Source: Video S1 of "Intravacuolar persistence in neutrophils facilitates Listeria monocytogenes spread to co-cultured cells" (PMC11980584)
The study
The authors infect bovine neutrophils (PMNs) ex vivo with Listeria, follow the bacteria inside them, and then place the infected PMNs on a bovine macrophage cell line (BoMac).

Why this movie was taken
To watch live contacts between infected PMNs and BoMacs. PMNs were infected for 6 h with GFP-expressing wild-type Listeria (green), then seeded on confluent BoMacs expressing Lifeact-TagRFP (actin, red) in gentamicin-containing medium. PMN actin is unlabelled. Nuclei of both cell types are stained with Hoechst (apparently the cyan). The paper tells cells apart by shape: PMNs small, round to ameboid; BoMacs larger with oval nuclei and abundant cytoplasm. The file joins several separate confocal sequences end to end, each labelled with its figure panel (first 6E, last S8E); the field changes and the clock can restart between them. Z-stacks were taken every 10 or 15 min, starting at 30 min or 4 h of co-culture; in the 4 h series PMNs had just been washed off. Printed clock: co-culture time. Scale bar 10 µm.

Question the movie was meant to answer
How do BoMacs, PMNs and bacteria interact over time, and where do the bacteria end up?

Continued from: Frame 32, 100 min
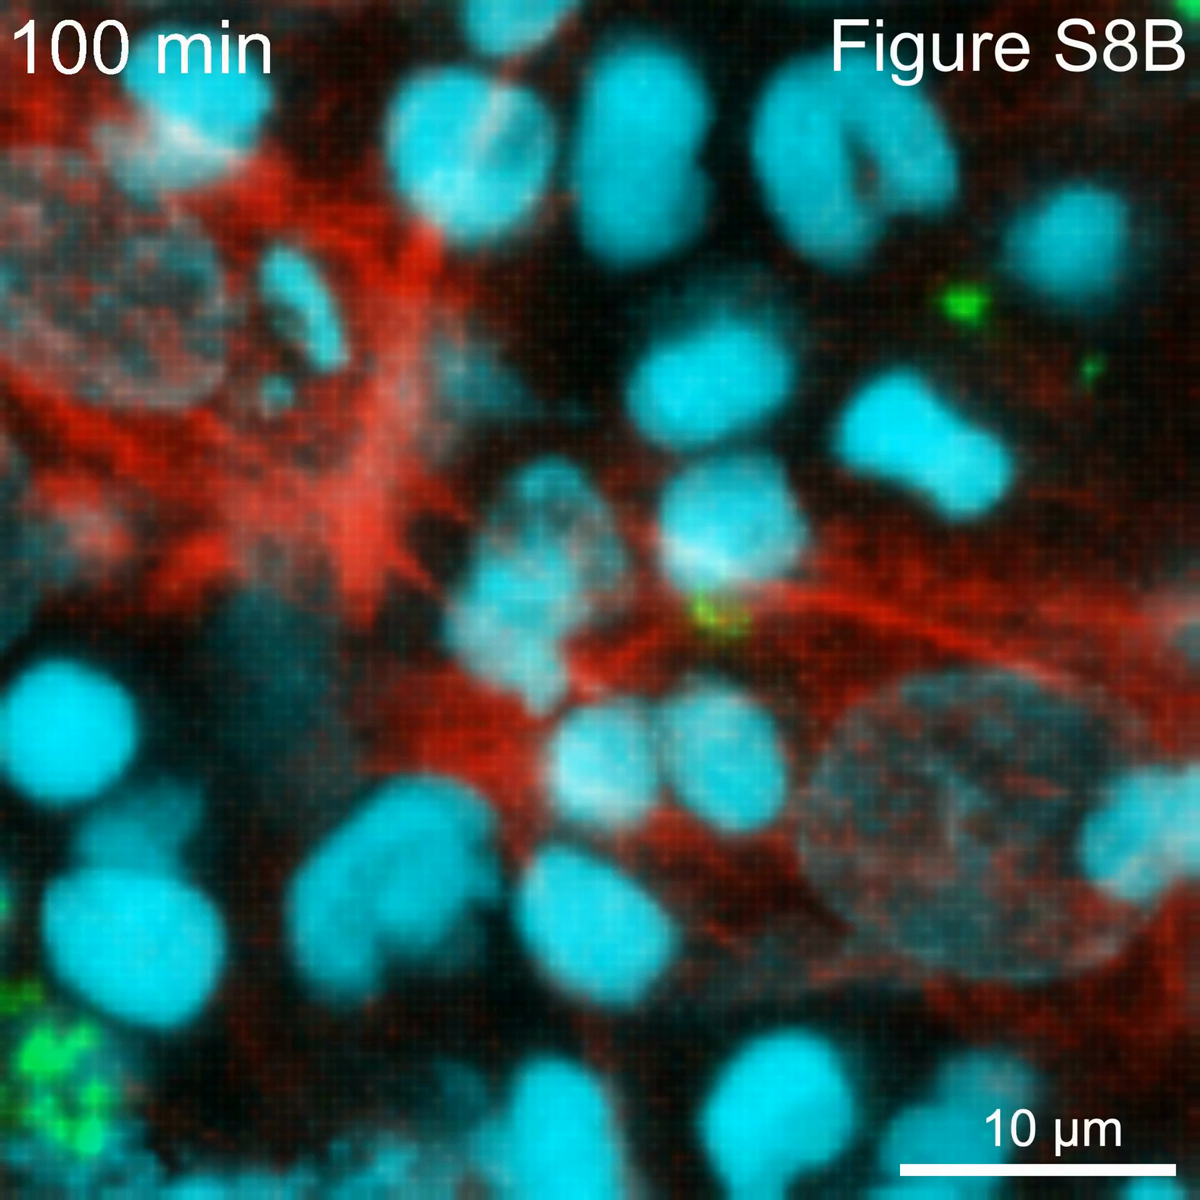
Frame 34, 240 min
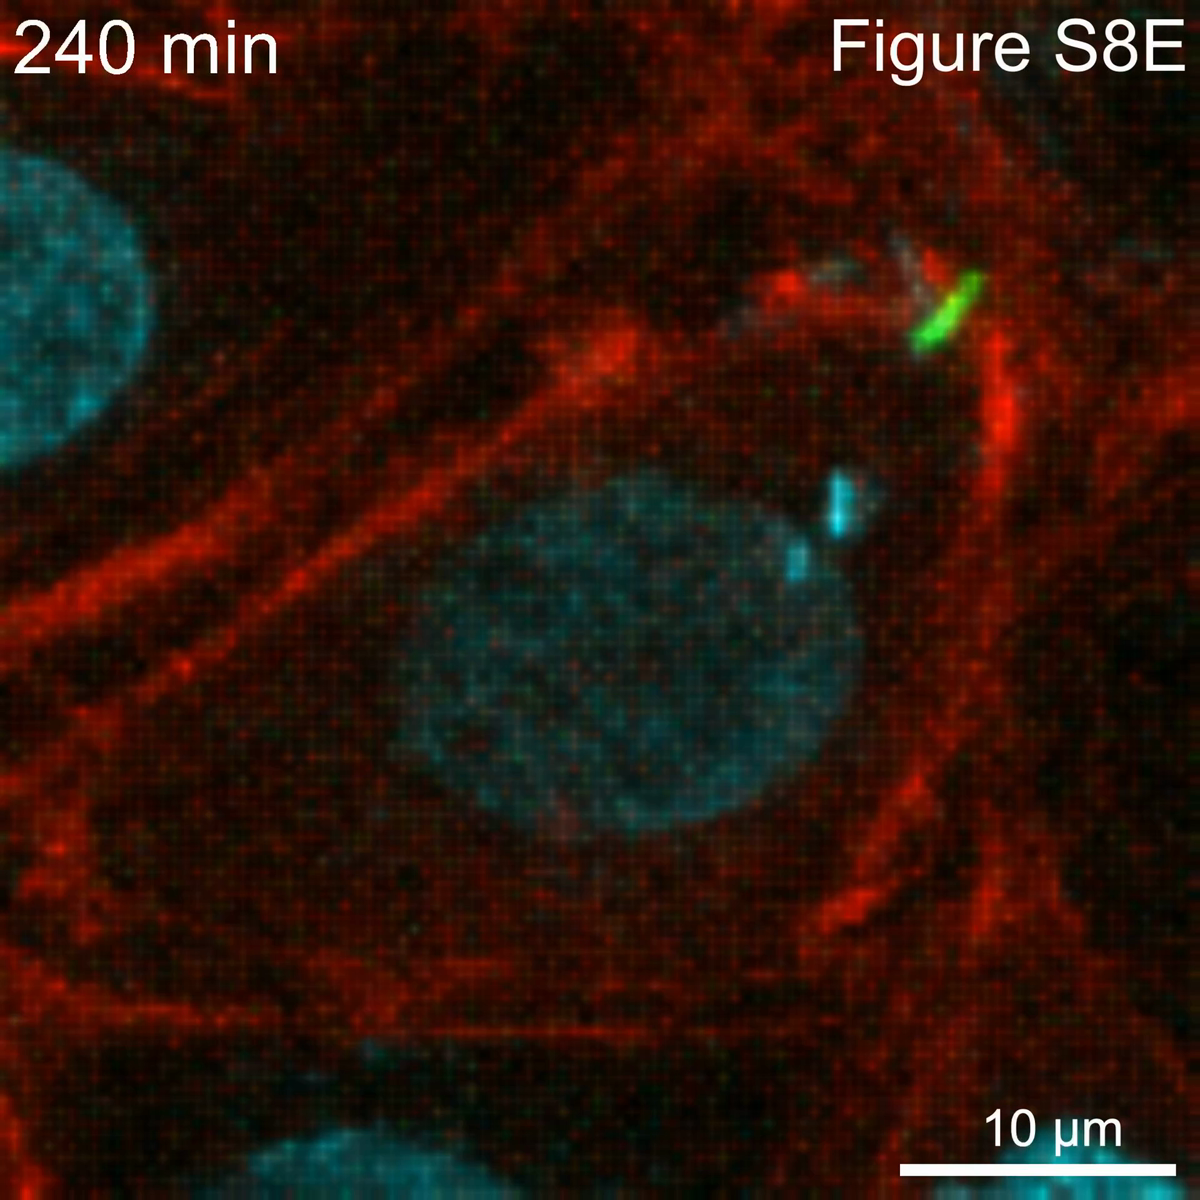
At 4 h, with the neutrophils washed off, a macrophage appears to retain a few Listeria that may differ in viability. This is a new field, so delivery by PMNs was not seen. No intact PMN nucleus surrounds the bacteria. One rod about 3.2 µm long keeps strong GFP at the BoMac's actin-rich edge and stains only faintly with Hoechst. Survival in gentamicin favours an intracellular site, though attachment outside is possible. Lifeact patches touch it, but they merge with cortical actin and form no tail, so cytosolic escape remains unproven. Two short, Hoechst-bright, GFP-negative bodies at the BoMac nucleus are bacterium-sized and straight, probably dead Listeria that lost GFP and became dye-permeable; PMN nuclear debris is the alternative. Faint rod-like streaks beside the live rod stain about as weakly as it does but lack GFP, so they may be bacteria that lost GFP without becoming strongly stained, or debris.

In the earlier field, by 110 min the mottled PMN nucleus had stretched into joined lobes with a narrow neck, which fits a PMN deforming rather than being digested. The GFP spot on the actin cable had vanished, giving transfer no support, while the curved remnant persisted.

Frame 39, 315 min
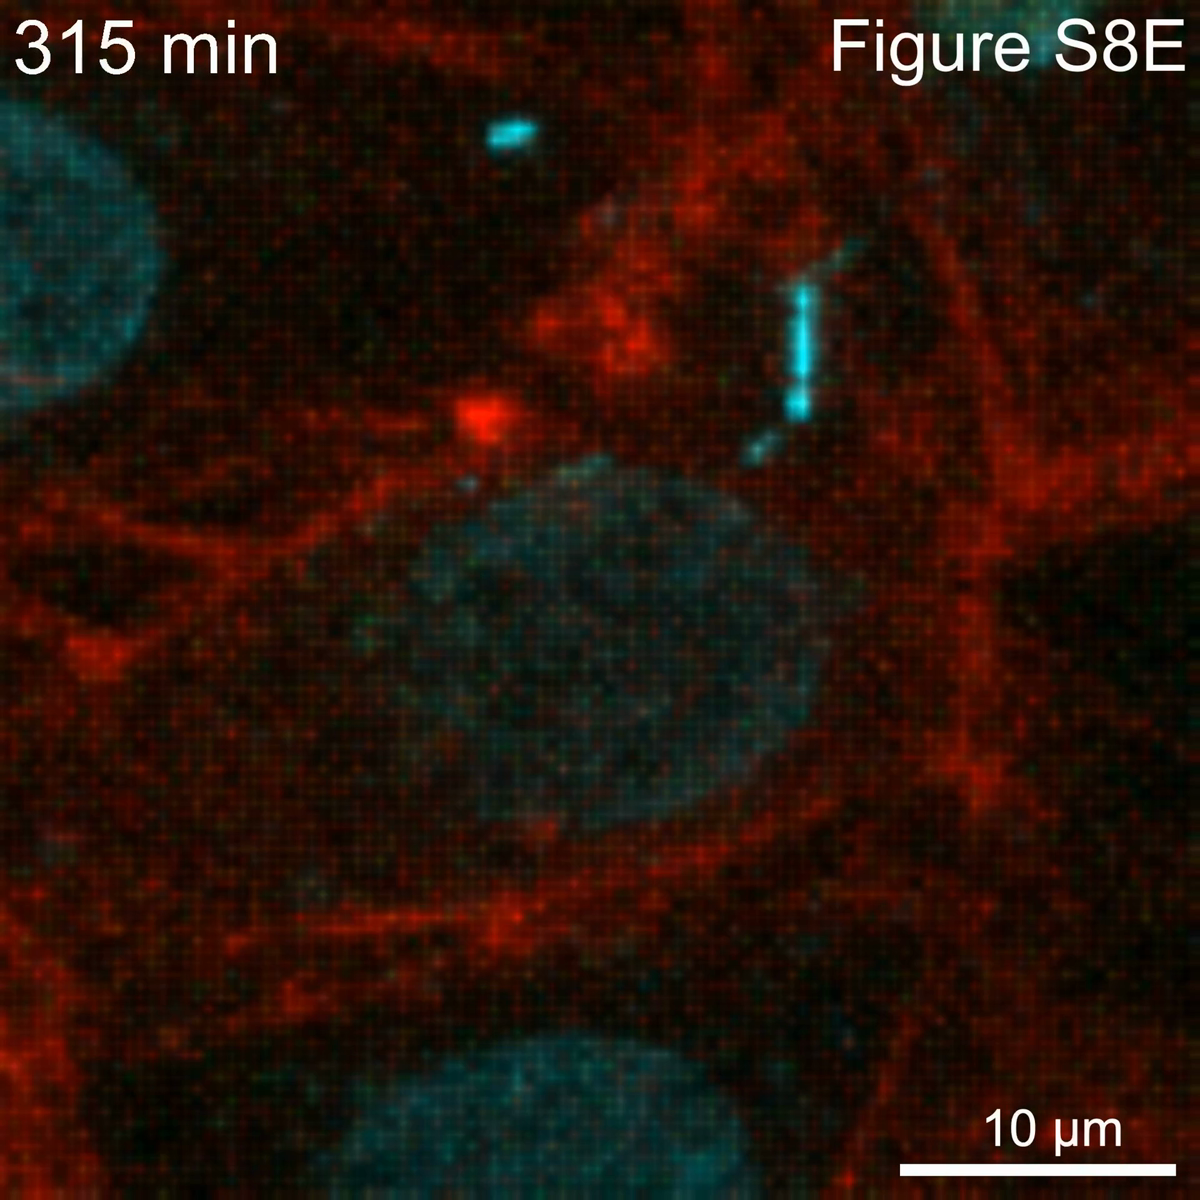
The macrophage probably kills its last visible live Listeria here, after a brief burst of actin. The rod kept its GFP to 270 min, when Lifeact enclosed it in a rounded body about 6 µm wide. It measured 3.2 µm at 255 min and 4.3 µm at 270 min, a change more likely from levelling out of a tilt than from growth in 15 min. By 285 min that actin had largely cleared while GFP persisted. By 300 min a GFP-negative rod about 4.5 µm long lay a few micrometres closer to the BoMac nucleus, with roughly four times the Hoechst signal of the GFP-positive rod, and it remains nearby at 315 min. If it is the same bacterium, as length and position suggest, its envelope probably became leaky, losing GFP and admitting dye, perhaps through phagosomal attack. Gentamicin leaking in, or the live rod leaving the imaged depth, are alternatives. No tail formed, so actin flashing on a phagosome or late uptake fits better than cytosolic escape.

This change strongly supports reading the earlier Hoechst-bright bodies as dead Listeria. They travelled along the nuclear edge and faded, consistent with transport and digestion in phagosomes. Another bright body near the neighbouring BoMac nucleus has no visible origin.

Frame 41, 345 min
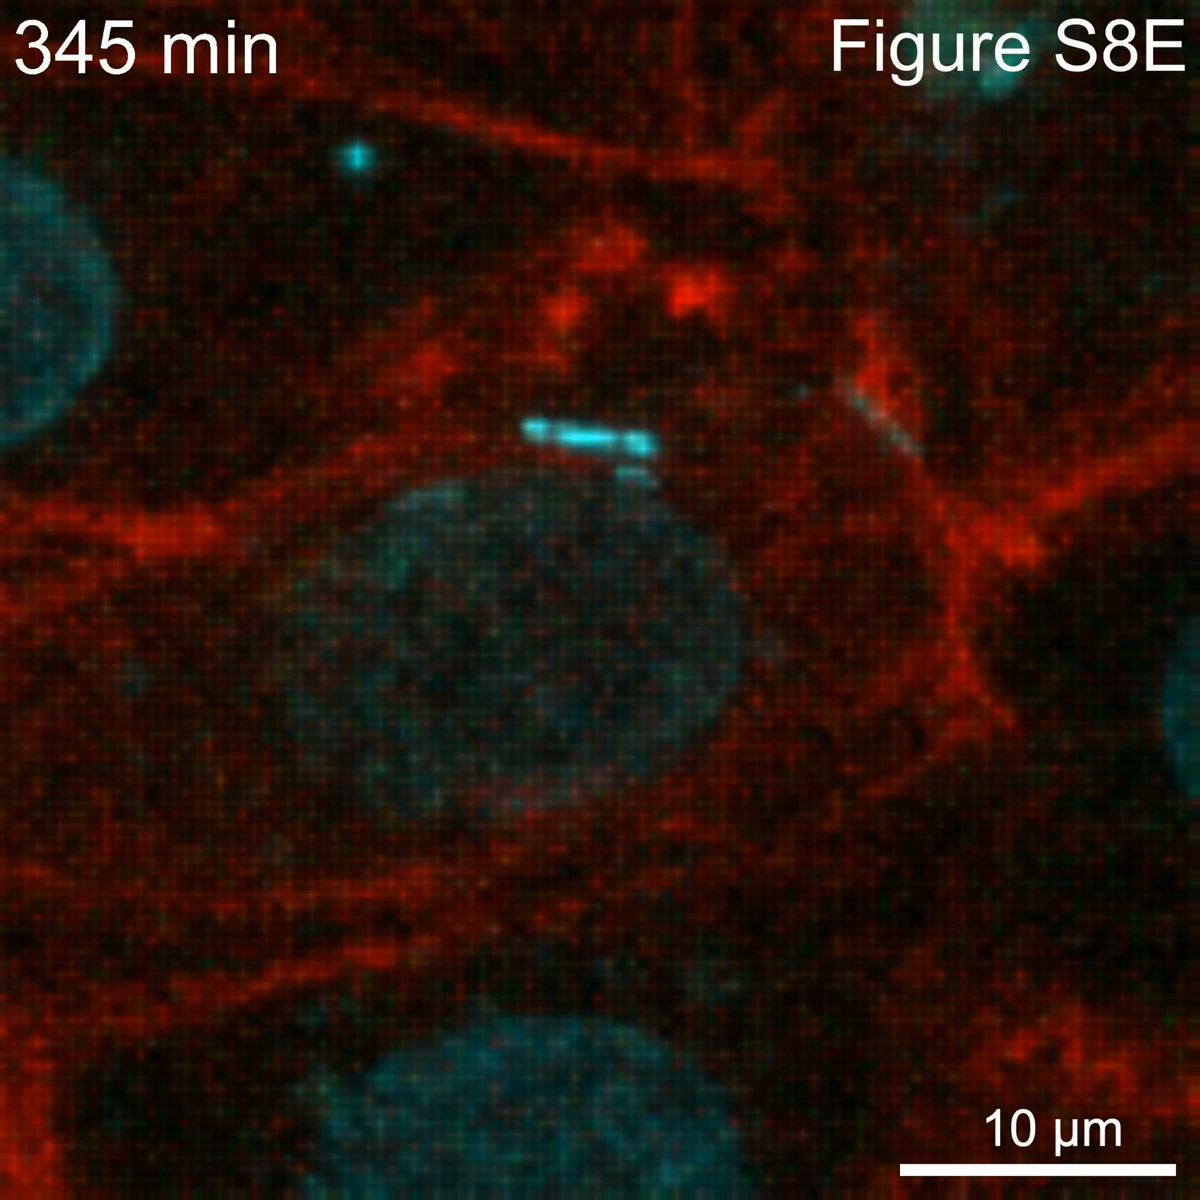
The macrophage appears to be carrying a dead Listeria toward its nucleus, probably inside a phagosome. The Hoechst-bright rod turned steadily through about 95° and moved roughly 6 µm relative to the drifting BoMac nucleus, ending against the nuclear edge. Dynein-driven transport is a likely cause, though microtubules are unlabelled. The rod stayed about 4.7 µm long and regained no GFP, so neither growth nor recovery is evident. No GFP-positive rod reappeared, which modestly supports killing over a live rod leaving the imaged depth.

At 330 min, rounded Lifeact lay along one side of the rod, but by 345 min the rod was clear of it. This lateral, brief contact fits actin flashing on a phagosome or chance passage through cortical actin, not an ActA tail.

The short fragment stays at the nuclear edge, while a faint streak, perhaps the live rod's former neighbour, now lies along border actin. The other bright body moved only about 3 to 4 µm once cell drift is allowed for, and it looks shorter, from breakdown or tilting.

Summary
Infected neutrophils act as motile carriers of Listeria, while macrophages contact, probably engulf and sometimes lose them. In 6E, a BoMac apparently enclosed a PMN with its bacteria by 60 min. The PMN nucleus fragmented by 75–90 min, yet one rod kept its GFP to 105 min at an unchanged length of about 3.5 µm. A ring-shaped nucleus wrapped in Lifeact there is probably a stalled mitotic BoMac, not a captured PMN. In 6F, rods came to lie over a BoMac nucleus at 60 min. Lifeact flared beside them at 50 and 90 min, formed a tail-like streak at 100 min, and was gone by 110 min. In S8A, a BoMac drew in one infected PMN by 90 min but pulled back from a heavily infected one by 110 min. In S8B, PMNs delivered bacteria and often left with them, and an uninfected-looking PMN was briefly arched by actin at 50 min. In S8E, a GFP-positive rod persisted to 285 min. A Hoechst-bright, GFP-negative rod appeared nearby at 300 min and reached the nuclear edge by 345 min, suggesting killing within a phagosome. These are separate fields, so the order of fates is inferred.

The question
The movie answers this partly. PMNs carry Listeria across BoMacs, and BoMacs probably take up some PMNs with their cargo. The best evidence is 6E at 60–105 min, where the PMN nucleus disappears and a GFP-positive rod remains, supported by S8A at 80–110 min. Many bacteria instead stay with migrating PMNs, as in S8B at 90–100 min. Within BoMacs, some probably persist at least briefly (6E, 6F), and some probably die (S8E, 285–345 min). Unlabelled PMN borders and BoMac membranes leave enclosure unproven, and the missing phagosome marker leaves the compartment unknown. The streak at 100 min in 6F is the only candidate actin tail; seen in one frame, it does not settle cytosolic escape, and 10–15 min gaps could miss brief events.

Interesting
1. BoMac actin gathers around bacteria and clears within one to three frames (6F, 50 and 90–100 min; S8E, 270 min). Phagosomal actin flashing would explain this, as could uptake or brief ActA activity. ActA deserves weight because Listeria numbers rise in BoMacs much as in Caco-2 cells (PMC12170700). Fairly sure it is transient, unsure why. Test: ΔactA and Δhly strains, a phagosomal membrane marker, and imaging every 10–20 s.

2. GFP loss coincides with a Hoechst-bright rod nearby (S8E, 285–300 min), about four times brighter in Hoechst than the live rod and beaded from 300 min. Envelope failure and several compacted nucleoids in a filament or undivided chain could explain this. Fairly sure of the staining difference, less sure it is one bacterium. Test: faster imaging with a membrane-impermeant DNA dye, a LAMP1 or pH reporter, and a septum stain.

3. Bacterial load did not obviously predict capture: a heavily infected PMN was not taken in by 110 min (S8A), while one without visible Listeria was gripped for a time (S8B). PMN death signals may matter more. This is speculative from a few cells. Test: label PMN membranes, add annexin V, block phosphatidylserine or caspases, and score uptake against load.

